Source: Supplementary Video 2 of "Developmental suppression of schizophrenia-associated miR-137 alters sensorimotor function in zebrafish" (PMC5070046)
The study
The authors raise or lower miR-137, a small regulatory RNA linked to schizophrenia risk, in developing zebrafish and test what it does in the nervous system and in early behaviour. One tool is MO137-02, an antisense morpholino injected at the one- to four-cell stage and designed to block miR-137 maturation.

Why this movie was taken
It documents the touch-response assay. Freely moving fish are watched under a binocular microscope and touched lightly on the trunk or tail; in the assay each fish is scored for whether it swims in response. According to the supplement, these fish received 8 ng of MO137-02 and are 28 hours post fertilization; the match rests on file order, and the stage is uncertain because the fish look older in the frames. A separate video shows control-morpholino fish. Single greyscale transmitted-light view, no fluorescent marker, no labels, clock or scale bar; frame interval not given. Many frames are repeats (about 289 distinct of 1183).

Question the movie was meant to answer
How do fish injected with this morpholino behave on their own and when touched?

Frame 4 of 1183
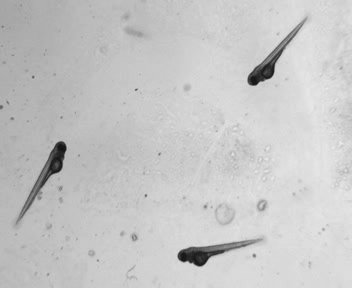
Three morpholino-injected zebrafish lie separately on the dish floor, and the system under test in each is the escape circuit linking skin to swimming muscle. In zebrafish of about this age, a light touch on the trunk or tail excites Rohon-Beard sensory neurons, whose endings branch in the skin. They drive spinal interneurons and hindbrain reticulospinal cells, including the Mauthner neurons. Motor neurons then contract the muscle of one flank into a sharp bend, and left-right alternation carries the fish away. The assay reads this whole chain, so a failure could arise in sensation, central wiring, motor output or muscle, or from general morpholino toxicity.

The fish have the anatomy to swim: each has a straight, tapering trunk and tail, a dark eye, and a rounded yolk ball with its extension still supplying food. The straightened head, heavy eye pigment and modest yolk suggest they are nearer two to three days old than 28 hours. Gross body formation therefore looks largely spared, though this view cannot show the neurons. All three are uncurved and no probe is in view, which fits rest before stimulation; one frame cannot show whether they move spontaneously. Lying on the side is common before the swim bladder inflates, so posture alone indicates no defect.

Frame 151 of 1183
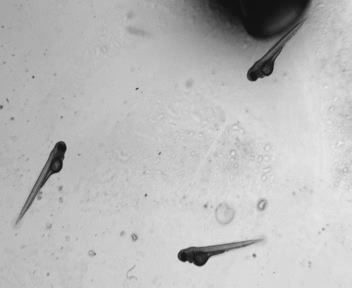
The fish whose tail the probe reaches makes no visible escape. Before that, all three fish hold position with straight bodies, so no spontaneous swimming appears in this stretch. When the probe comes down over this fish's trunk and tail, and then lies beside the tail, the fish stays in place, with no sharp flank bend and no swim away. Its head shifts by only a small fraction of body length, and nearby floating specks shift too, so water movement, refraction around the probe or a slight push explains this better than muscle contraction.

In healthy larvae of this age, firm contact usually triggers a bend within tens of milliseconds and then a swim. A twitch could be missed between frames, but a sustained swim would have left the fish elsewhere. If the probe truly pressed the skin, which depth hides, the block could lie anywhere from Rohon-Beard sensing to muscle. The two unapproached fish stay still and do not test the reflex.

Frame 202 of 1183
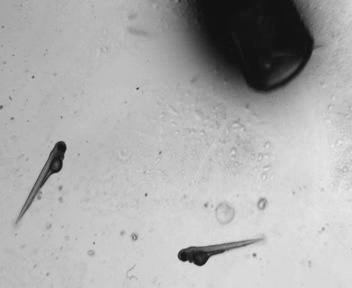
The touched fish still does not launch an escape, and this time contact is much better supported. Across repeated probe passes over its tail, its body swings in steps from a steep diagonal to nearly horizontal, while the head and yolk stay almost in place and the trunk stays straight whenever it can be seen. That looks like a limp body pivoting about its heavy front end as the probe sweeps the tail. An active escape would bend one flank, turn the head and carry the fish away. A weak or very brief contraction hidden by the probe remains possible.

This eases the earlier doubt about contact and suggests that repeated stimulation does not recruit sustained swimming, though it cannot separate a sensory, central or muscle failure. By the end the probe covers the fish, but what appears to be its tail tip protrudes close to where it lay, suggesting it has not left. The two untouched fish remain still.

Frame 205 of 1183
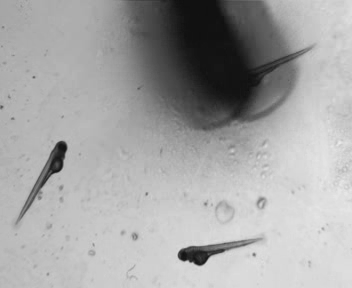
The touched fish has not escaped. As the probe slides off its tail toward the front of its body, the tail and rear yolk come back into view, with the tip within a small fraction of a body length of where it protruded before. This strengthens the earlier inference that the fish stayed under the probe. Its exposed trunk and tail are straight, with neither the one-sided flank contraction that starts an escape nor the alternating bends of swimming. The body's modest tilt is probably passive, from the probe's push.

The head is still covered, and two probe positions are blended in the image, so a very brief twitch could be missed. If the probe is now pressing the head or yolk region, which depth hides, it could also excite trigeminal sensory neurons, a second route to the hindbrain escape cells; no swimming follows within these few frames. The two untouched fish remain still, so the probe's movement nearby does not visibly rouse them.

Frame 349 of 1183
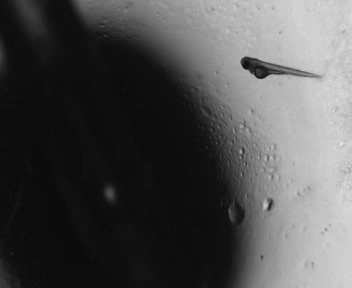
The first touched fish has not swum away: when the probe lifts it lies straight, displaced by only about a quarter of a body length in the direction the probe moved. This confirms the earlier inference that it stayed under the probe. The probe then returns over its trunk and tail, and the whole straight body pivots by almost 30 degrees, again with no flank bend or getaway, so this is probably one more failed touch. The probe's shaft later comes alongside and partly over its head, and it still does not leave, though depth hides whether the skin was pressed.

A second fish is now tested and behaves similarly. As the probe tip covers its trunk and tail, its tail swings to the other side of its original line while the head and yolk barely move. The trunk and tail look straight when they reappear, so passive pushing explains the turn better than a flank contraction, although a brief twitch could be missed. The failure of sustained escape therefore probably extends beyond one animal, without revealing which link fails. The third fish stays still without visible contact. By the end the probe's shadow hides these last two fish, leaving any late response unknown.

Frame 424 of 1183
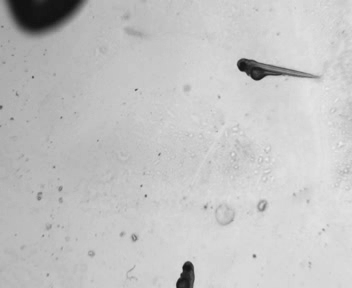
The third fish, which had shown no sign of contact before, now appears to launch an escape, so its touch-to-muscle pathway probably works. It first lies straight and still in its original place once the probe's shadow clears. The probe then settles over its tail and rear trunk and moves farther over it, while the head barely moves. The fish next reappears about one and a half body lengths headward, blurred and with its tail bent, and is then gone from the visible field.

Travel along its own head direction, with a curved tail, while the probe tip shifts the other way, indicates active swimming. Drag by the probe or water is much less likely, although the starting bend is hidden. A fish in the control-morpholino video likewise swims off while its tail is covered, so this animal's first clear test looks close to a normal response.

The two fish handled before did not visibly escape from similar contact, so responsiveness differs among these three animals. Unequal morpholino dose, sensory drive or contact strength could each explain that. The second fish reappears pivoted by roughly a quarter turn, its head near its old place and its tail out of view, as expected of further passive pushing rather than escape. The first fish stays put.

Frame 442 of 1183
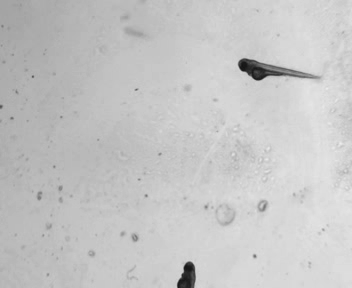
The two fish still in view are at rest: no flank bends, and each keeps its position and straight visible outline relative to the specks around it, so the small shared shifts are of the whole view. The probe withdraws and passes near the field edge without reaching either of them, so this stretch samples spontaneous behaviour, not the touch reflex.

Stillness here is weak evidence of a defect. In healthy zebrafish, spontaneous coiling fades by about a day, and before the swim bladder inflates larvae spend most of their time resting, with only occasional swim bouts. Quiet spinal motor circuits are therefore expected without skin input, and responses to water-borne vibration generally mature later than touch responses.

The fish that left does not return to view, so its displacement lasts, but where it stopped and whether it is still swimming cannot be seen.

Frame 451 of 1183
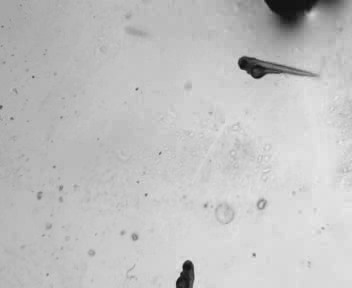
Neither visible fish responds as the probe returns: no flank bends, and each keeps its straight visible outline and its position relative to the nearby specks. The probe tip comes in on the back side of the fish seen whole, but stops roughly half a body length from its trunk with no visible contact. This is therefore an approach, not another failed touch, and it gives a resting baseline just before a possible stimulus.

The lack of reaction says little about the morpholino. Without pressure on the skin, Rohon-Beard neurons have little reason to fire. In healthy zebrafish, escapes from looming shadows appear only after several days, and the lateral line, which senses water flow, is still maturing at two to three days. A silent escape circuit is thus expected here, whether or not its touch pathway is impaired.

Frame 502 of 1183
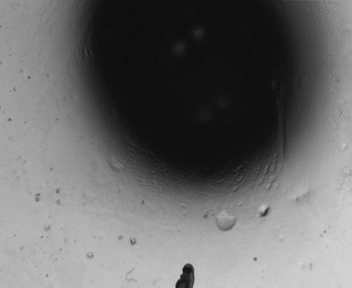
The fish seen whole is now stimulated without a visible escape. The probe crosses its tail and rear trunk, then its whole body. In the probe's shadow the head and yolk first shift slightly tailward, with the probe's movement; a faint, straight streak, probably its tail, then emerges at the probe's edge, turned roughly 70 degrees from its resting line. An escape would bend one flank and drive the fish headward, whereas tailward drift and a straight swing fit a limp body carried and pivoted by the probe. A brief flank contraction could still have contributed to the turn while the body was hidden.

Skin contact is therefore likely, so Rohon-Beard endings were probably deformed, yet no sustained swimming carries this fish off. Together with its neighbour's probable earlier escape, this favours an inconsistent response over a complete block, without showing which link fails. The other visible fish stays still, untouched.

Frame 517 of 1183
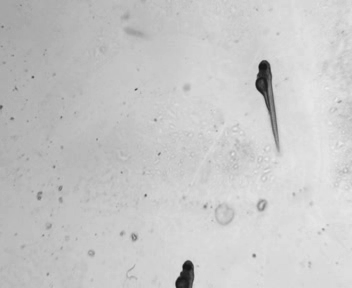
The stimulated fish has still not escaped. Once the probe lifts clear, it lies whole and straight along the line of the faint streak seen in its shadow, with the tail tip in nearly the same place, which confirms that the streak was its tail. It then keeps its place and angle while the probe leaves the field, with neither a delayed swim nor a correction of its new heading. Its turn therefore outlasted the contact without any visible follow-up, as expected of a body pivoted passively, although a brief bend under the probe remains possible.

In healthy larvae, touch-evoked swimming starts within a fraction of a second, so a late response was unlikely. The straight trunk shows no lasting one-sided contraction. Weak sensory drive, poor central recruitment or general ill health could each explain the silence. Habituation from repeated handling is another possibility, because escape circuits can become less responsive. The other visible fish stays at rest, untouched.

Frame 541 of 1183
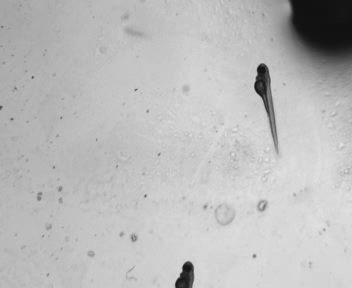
The stimulated fish stays at rest, and its escape circuit gives no visible output. It first holds position and its new heading with a straight trunk, so neither a delayed swim nor a spontaneous bout follows the earlier contact. When the probe comes back near its head, the whole body shifts a few percent of a body length away from the probe, still straight, while nearby settled debris barely moves. Water pushed by the probe, or refraction at the disturbed surface, explains this better than muscle, because an escape would begin with a sharp flank bend and turn the head.

The probe ends clear of the skin, so this is an approach and not another failed touch. It does show that a nearby disturbance can displace the fish slightly without any bend, which supports reading its small earlier shifts as passive. The other visible fish also rests, and its reflex is not tested here.

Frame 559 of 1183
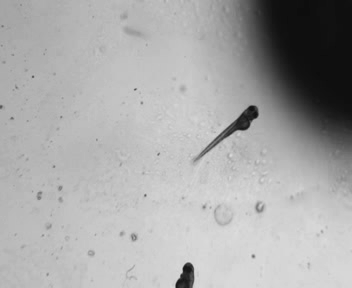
The fish is now handled firmly enough that skin contact is likely, yet it makes no visible escape. The probe comes down along its back, and the body first shifts slightly, still straight, as the probe closes in. The probe then sweeps over the whole animal. When it lifts, the fish lies straight, roughly half a body length away in the direction the probe swept, with its tail swung about 55-60 degrees. The yolk now lies on the opposite side of the body axis, so the trunk has also rolled about its length.

Sideways and tailward displacement with a roll fits a body pushed by the probe better than muscle-driven swimming, which normally carries a fish headward. A short flank contraction under the probe could still have contributed. Afterward the fish holds its new place and heading, without delayed swimming. That adds another probable failed response, though repeated handling may have habituated the circuit. The other visible fish remains untouched and still.

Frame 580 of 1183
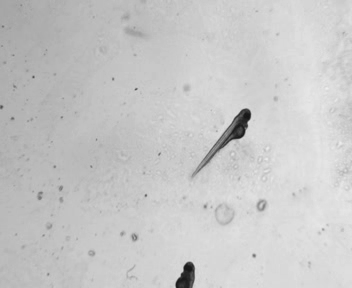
The handled fish is probably settling passively rather than swimming away late. As the probe leaves, its body rolls from an oblique view showing both eyes to a flatter side view with one eye and the yolk in profile. It also drifts by only about a tenth of a body length, mainly tailward, and turns about 9 degrees, with the tail end moving most. The trunk stays straight, with no flank bend, and much of the roll comes early, followed by slower drift.

Loose specks are still moving while settled debris stays in place, so residual water flow could carry the fish, and gravity could tip it onto its side. Weak muscle or fin activity is not excluded, but the small, backward drift argues against an escape.

The previous note's claim that the fish held its place and heading was slightly too strong. Its escape circuit still shows no delayed output, nor does the fish actively right itself; at this age, lying on the side is not by itself abnormal. The other visible fish rests untouched.

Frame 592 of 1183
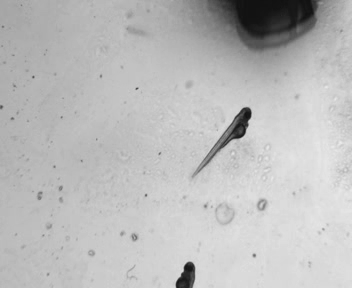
The handled fish has come to rest, and its escape circuit remains silent. Its position, heading and side-lying posture hold to within the small shift shared with settled debris, so the roll and backward drift seen earlier have ended. Suspended specks near its head still travel about a quarter of a body length, so the water is still moving. The fish has probably settled onto the dish floor, where flow is slower and friction holds it. A slide that stops this way, with the trunk straight throughout, fits passive settling better than weak swimming.

The probe then returns ahead of the head but stops roughly two-thirds of a body length away. With no skin contact, neither trigeminal nor Rohon-Beard endings should be strongly driven, so this is another resting baseline rather than a failed touch. No spontaneous bout or righting movement appears, which is unremarkable over so short a stretch. The other visible fish also rests untouched.

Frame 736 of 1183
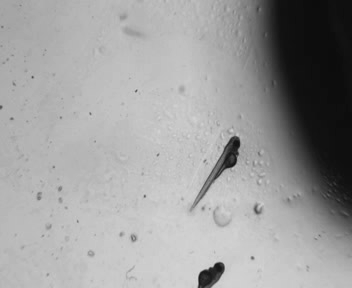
The handled fish is probably touched again, this time over the head and front trunk, and its escape circuit still produces no swim. When the probe moves off, the body has slid tailward by about a third of a body length, still straight. It then swings to a steeper angle as the probe lies along its back, and holds still once the probe leaves. Backward displacement fits pushing, since an escape would normally carry it headward. Trigeminal endings in the head skin may also have been pressed, so neither sensory route visibly recruits sustained swimming, though habituation remains possible.

The other visible fish, untouched in recent stretches, is now covered by the probe. When uncovered, its head lies roughly a third of a body length sideways and has turned about 30 degrees, but the fish has not swum off. Its shift toward the side where the probe ends suggests dragging. However, an escape bend also turns the head, and its tail is out of view, so a brief flank contraction is possible.

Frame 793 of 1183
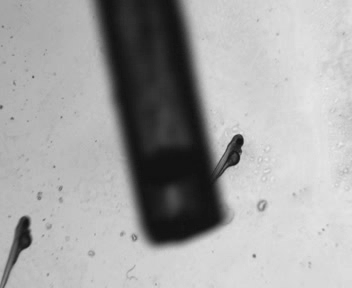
The fish near the field edge has lost its resting place, but its motor circuits need not have carried it. Its head stays put until the probe covers it, then its site is empty. Once the probe has swept aside, a fish lies about two body lengths away, on the side the probe moved toward. If it is the same animal, it travelled mostly sideways and tailward with its trunk nearly straight, over a distance similar to the probe's shift. Its yolk also appears on the opposite side, suggesting a roll. Dragging fits this better than an escape, although a hidden swim, or a return of the fish that left earlier, is possible.

The handled fish keeps its place and heading after the probe passes over it, and the loose sphere beside its tail also stays. The probe probably passed above them, so this silence is not a convincing failed touch. The probe now overlies its tail again; the visible head and front trunk show no response yet.

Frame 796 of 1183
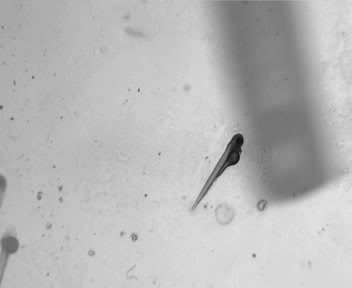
The fish near the field edge probably swims under its own power, though nothing visibly touches it. First it shifts by a small fraction of a body length away from the probe, its head smeared while the yolk stays sharp. A second, fainter outline then appears roughly two-thirds of a body length headward, partly out of view, while its previous outline persists because two moments are blended. Settled debris around it stays put and the probe is moving off on the far side, so drag is less likely. The smeared head could be a fast turn, but no clear flank bend is resolved.

Spinal motor circuits and muscle therefore probably work in this animal. The trigger could be a late effect of handling, water movement or a spontaneous bout. The earlier note's preference for dragging to explain its previous displacement now looks less secure.

The handled fish does not respond: its tail emerges straight, and its position and the loose sphere nearby are unchanged, so firm contact remains doubtful.

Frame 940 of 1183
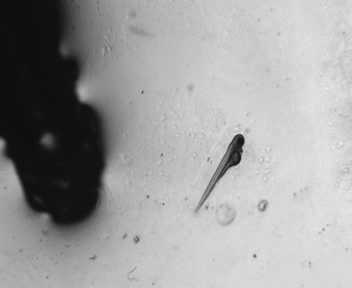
The fish near the field edge has left its resting place, and both of its blended outlines disappear early in this interval while settled debris around them stays put. Because the probe was on the far side, this supports active headward swimming, so spinal motor circuits and muscle probably work in that animal, although its final path lies out of view. Unless it is the earlier swimmer returned, two of the three fish have now probably swum at least once. Either way, complete paralysis across the group is unlikely, and an unreliable response to touch is the better reading.

The remaining fish rests with a straight trunk for a long stretch without the probe. The probe then crosses its tail and rear trunk, while the head and front trunk stay in place, and withdraws. The body briefly looks narrower and steeper, but the sphere beside it is distorted too, so a curved water surface explains this better than a contraction. The fish returns to almost the same place and heading. The tail was covered, but nothing moved enough to prove pressure on the skin, so this is a possible, not a clear, failed touch.

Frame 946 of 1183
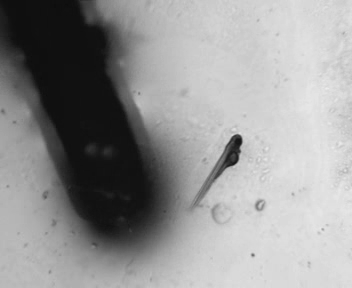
The remaining fish stays at rest as the large handling object returns toward its back and tail, and its escape circuit gives no visible output. The object halts about half a body length from the tail with no sign of contact, so Rohon-Beard endings probably receive little drive. This is another approach, not a failed touch.

The trunk stays straight, without a flank bend or head turn. The tail tip appears to move a few percent of a body length toward the object, but the sphere beside it shifts similarly, while debris farther away moves less. A water surface distorted by the object therefore explains the shift better than muscle contraction.

The silence shows that a large object nearby, with whatever water movement it causes, does not rouse this fish over these few frames. At this apparent age that need not reflect the morpholino, since touch is normally a much stronger trigger.

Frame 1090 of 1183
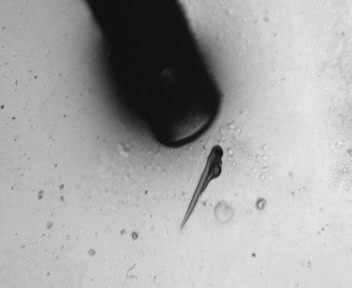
The remaining fish is now touched repeatedly, yet its escape circuit still drives no visible swim. Early in this stretch the probe covers its tail and rear trunk several times. The tail end is carried sideways until the body has turned about 17 degrees, then later swings back, while the sphere and settled debris beside it keep their places when the probe is clear. Refraction cannot explain that, so the skin was probably pressed. The trunk stays straight and the head barely moves.

The probe then pulls back toward the head with the tail caught under it, and the straight body swings by roughly 60 degrees or more, pivoting near the head. The probe next comes down over the fish again, the tail swings back beneath it, and the animal is uncovered straight, close to its earlier heading. Both swings follow the probe's strokes, so passive pushing explains them without a flank contraction, although a weak twitch could be hidden. As the probe lifts, the body slides sideways and tailward, ending about a quarter of a body length from where it began, the wrong direction for an escape.

Rohon-Beard endings were probably deformed many times here without recruiting swimming. Weak sensory drive or poor central recruitment fits, but habituation or injury from repeated handling could look the same.

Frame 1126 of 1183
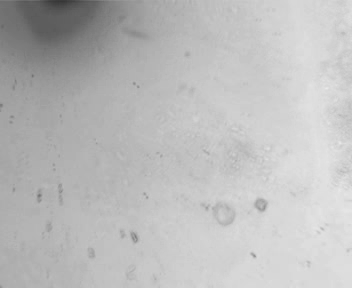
The last fish finally escapes, so its motor circuit can still answer touch after long handling. At first it does not. The probe passes over the head and front trunk, and later the tail, and the body turns stepwise until it lies much flatter. The head shifts by less than half a body length and there is no getaway, which fits passive pushing.

The probe then covers the trunk and tail so that only the head and yolk project. In the next distinct view the fish is clear of the probe, blurred by motion and turned by nearly a right angle. It then travels headward by most of a body length, leaving only its tail at the field edge, and is gone. The probe pulls back the opposite way and the sphere nearby stays put, so drag cannot explain the path. The fast, large turn followed by headward travel is what a one-flank contraction and then swimming would produce, although the bend itself falls between views.

Spinal motor circuits and muscle therefore still work in the fish that failed most often. Paralysis and simple exhaustion are poor explanations for its earlier silence. A raised touch threshold, or unreliable recruitment of hindbrain and spinal neurons, fits better, though unequal contact force between touches could also contribute.

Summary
In zebrafish of this apparent age, touch excites Rohon-Beard neurons in the trunk and tail or trigeminal neurons in the head. These recruit hindbrain and spinal circuits that bend one flank and then drive swimming. The three fish have straight, well-formed bodies and start at rest (frame 4). Through frame 349, the probe repeatedly turns or shifts one fish and pivots a second, without an escape. The third fish, on its first clear contact, swims headward with a bent tail and leaves (about frames 395-403). From frames 451 to 1111 the first fish is pushed, turned and rolled many more times, making about ten contacts that moved its body without a visible swim. A fish near the field edge, probably the second, shifts headward without visible contact and leaves (frames 795-803). The first fish finally turns by nearly a right angle and swims out of view as the probe presses its trunk and tail (frames 1113-1117). The frame interval is unknown, so latencies cannot be measured.

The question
On their own, these fish mostly rest, as do the control-morpholino fish before touch; the swim at frames 795-803 may be spontaneous or a late effect of handling. When touched, the response is reduced but not absent. One fish escapes on its first clear test, one is pivoted without escaping, and one ignores about ten contacts before escaping. In the control video one fish undulates away while its tail is first covered. The other stays through one probe pass and escapes with a clear bend on the next, so a single failure is not abnormal, but ten are. The authors' caption likewise reports normal spontaneous activity with reduced or absent touch responses. Two control and three injected fish, unequal contact force, hidden contacts, uncertain stage and possible habituation limit the comparison. One morpholino without rescue cannot prove that miR-137 loss is the cause.

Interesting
First, escape is intermittent rather than lost: the fish that fails most (frames 151-1111) still turns and swims at frames 1113-1117. This suggests a raised sensory threshold or unreliable Mauthner or spinal recruitment. Moderate confidence. Test with calibrated touches, long rests and high-speed video, plus calcium imaging of Rohon-Beard and Mauthner cells, in control, p53-suppressed and miR-137-rescued fish. Rests matter because touch-evoked escapes of restrained larvae habituate at 3-4 days (PMC6449028).

Second, motor output is probably spared. At least two injected fish swim here, and in the authors' light-flash video the fish captioned as MO137-02 bends and swims after the flash. That moves suspicion toward touch input or its central recruitment. In maco mutants, Rohon-Beard cells that cannot fire abolish the touch response although the fish can move (PMC4849578). Moderate confidence. Test by recording sensory and motor nerves during touch, and by driving swimming without the skin.

Third, pushed fish keep new headings and settle on their sides without visible righting (frames 559-592). This might reflect low postural drive or weak vestibular input, but side-lying is common before swim-bladder inflation, and a side-lying view also appears in control fish. Low confidence. Test by measuring righting and tilt-evoked eye movements in stage-matched controls.

